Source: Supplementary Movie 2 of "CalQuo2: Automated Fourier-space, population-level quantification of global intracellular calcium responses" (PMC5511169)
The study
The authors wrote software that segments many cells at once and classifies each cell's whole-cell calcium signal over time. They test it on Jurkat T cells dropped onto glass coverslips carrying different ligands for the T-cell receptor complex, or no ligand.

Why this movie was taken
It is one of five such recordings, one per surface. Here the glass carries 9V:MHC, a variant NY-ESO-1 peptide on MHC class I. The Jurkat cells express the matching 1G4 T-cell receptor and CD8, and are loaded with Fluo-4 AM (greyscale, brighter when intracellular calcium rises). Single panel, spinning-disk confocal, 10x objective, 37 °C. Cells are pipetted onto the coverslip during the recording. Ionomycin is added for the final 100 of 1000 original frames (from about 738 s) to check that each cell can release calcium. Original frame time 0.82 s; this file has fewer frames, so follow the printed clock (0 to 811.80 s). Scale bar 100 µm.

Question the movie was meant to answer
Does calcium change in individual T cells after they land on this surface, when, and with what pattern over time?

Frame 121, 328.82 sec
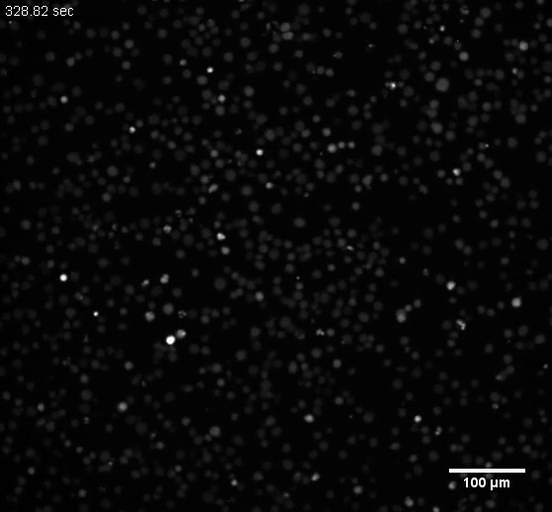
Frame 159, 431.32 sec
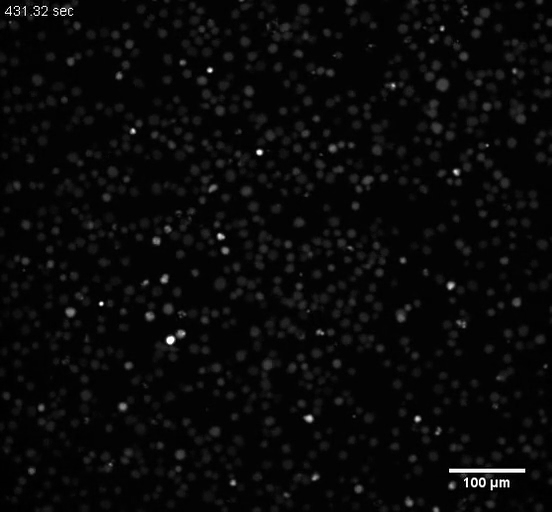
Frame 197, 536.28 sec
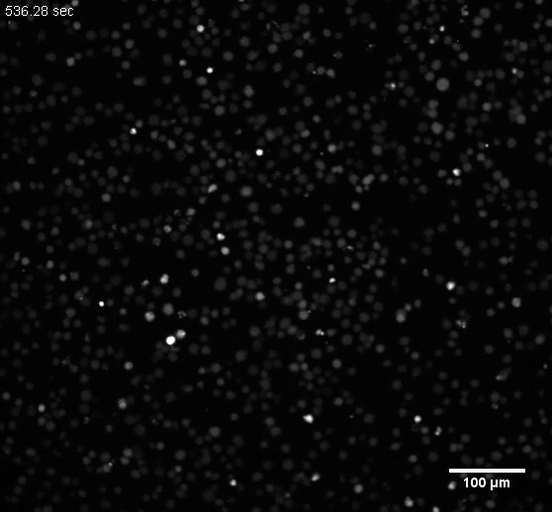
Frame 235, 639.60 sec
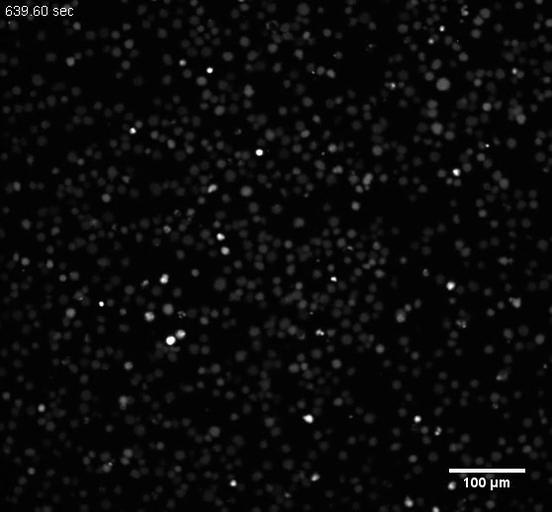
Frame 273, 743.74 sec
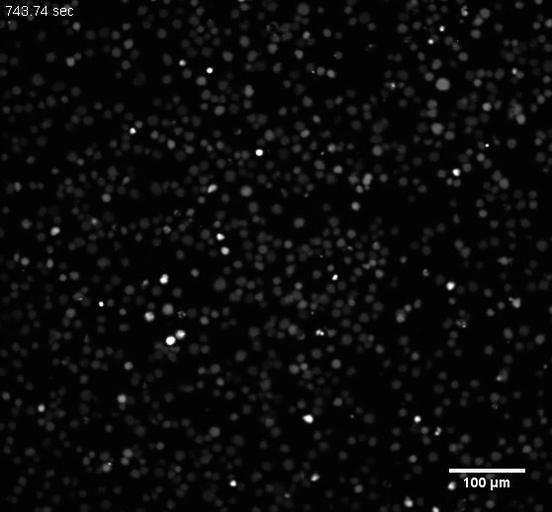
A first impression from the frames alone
One touching pair fires together in repeated episodes, with long and mostly increasing pauses. Seen in frames and recorded in the notes: both cells rise together near 284, 340, 440, 573 and 689 s. The gaps are about 56, 100, 133 and 116 s, and the later peaks are weaker. Repeated joint firing is hard to attribute to one chance coincidence. Inference: the pair may share cytoplasm after incomplete division, be coupled through junctions or ATP, or inherit matched state. The weakening suggests incomplete store refilling or fading drive. Which cell leads is not resolved.

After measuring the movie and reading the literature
Some touching T-cell pairs fire calcium in turn
In this movie one touching pair of T cells flashed calcium together five times, one cell following the other by about 4-7 seconds with the upper cell first in four and the lower in one, and similar matched pairs appear on glass without antigen, but how the cells are linked was not tested.

What links the cells could not be tested: these files hold no bridge label, no blocker and no bleaching. What follows is timing evidence.

The first reader saw a touching pair brighten together five times. The pixels confirm five episodes and sharpen them: the cells fire in turn. In outer-half traces they reach half-rise 3.8 to 6.6 s apart in 5 of 5 episodes, upper cell first in four and lower first in one. Frames 103, 160 and 208-209 show one cell lit with its partner dark or dim, which rules out blur and one well-mixed cytoplasm. Peaks fade. The lengthening of pauses rests on one short first gap.

Across five movies, 9 of 72 active touching pairs had matched timing, against 18 of 1,523 pairs farther apart. By surface: no antigen 3/37, 4D:MHC 4/14, 9V:MHC 1/3, UCHT1 1/18 and OKT3 none eligible. Some hits at 7-8.5 pixels may be crosstalk. In the five clear pairs all 17 timed episodes matched, and both orders occurred in three pairs, though several lags fall within one 2.7 s frame. So the behaviour does not need antigen, and most touching pairs lack it. In one antigen-free trio two cells fired together five times while the third stayed at rest; the third fired once by itself.

The best reading is a signal passed either way inside certain doublets, starting release in the receiver. Matched but unlinked cells would be expected to drift apart over such irregular gaps, though this is argument, not test. The main pair came into view already touching, so sisters joined by a division bridge are plausible. Support is weak: early co-arrival predicts correlation at p 0.03 only, and the automatic estimate put this very pair in the other class. Gap junctions or ATP remain equally open. Other evidence against: UCHT1 showed no excess in touching pairs beyond 7.5 pixels, and episodes differ in fine structure.

The paper treats each cell as independent. Figures 1-5, Fig. S1 and the supplement text contain nothing on pairs. The nearest paper opened, PMC7279457, reviews channels at T-cell contacts that support calcium rises. New here are lagged, order-changing paired episodes in Jurkat doublets, also without antigen; calcium coupling between cells is otherwise a known kind.

Limits: one compressed recording per surface, and a pair picked because it was striking.

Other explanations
Gap junction or pannexin/ATP at the contact (about 40% together): routes known at immune-cell contacts (PMC7279457); needs only contact. A third touching cell not joining, in two groups, counts modestly against ATP, but it could be unresponsive. Not separable from a bridge here.
Matched state without coupling (about 10%): would explain similar resting level and latency, and leader changes do not exclude it; but 5/5 matches across irregular 56-133 s gaps are hard to hold without a link.
Shared local trigger such as flow, focus or medium (about 5%): neighbours do not join in checks.
Chance (about 3% for this pair, picked for being striking): 0.8 of 5 expected; touching excess 9/72 against 18/1523.
Blur or double segmentation (about 1% here): partner near baseline at frames 103 and 160. More likely for the 7-8.5 px UCHT1 and 4D hits.
Single bilobed cell with one well-mixed cytoplasm: rejected by separate rises; a pair late in division is not rejected.

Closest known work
PMC7279457 (nearest; passages read): review in which connexin and pannexin channels at T-cell contacts support calcium rises. Same: contact-dependent signal. Different: passages concern mostly T cells with dendritic or other partners, not repeated paired episodes in T-T doublets. PMC3784497 (passages read): calcium traces of many single T cells, oscillations included; no neighbour synchrony in the passages read. PMC11032476 (abstract only): gap-junction calcium communities in Drosophila blood progenitors. PMC3102083 (abstract only): intercellular bridges in zebrafish epiblast. What is left as new: lagged, leader-changing paired episodes in Jurkat doublets, also without antigen. Search was limited to open-access titles and abstracts.

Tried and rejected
Blur: outer-half ROIs and frame strips. Zero-lag shared cytoplasm: lags of 3.8-6.6 s in 5/5. Fixed leader: 1 of 5 reversed. Antigen needed: 3/37 pairs match without antigen. General effect of contact: 63/72 do not pass. My earlier statement that only two of the control trio fire was wrong: the third fires once, out of step. Automatic onset finder mixed slow rises with sub-spikes; episode timing used instead. Derivative correlation is a weaker separator: 16/148 touching against 109/3430 farther pairs above 0.5, and many far pairs exceed 0.6 by chance.

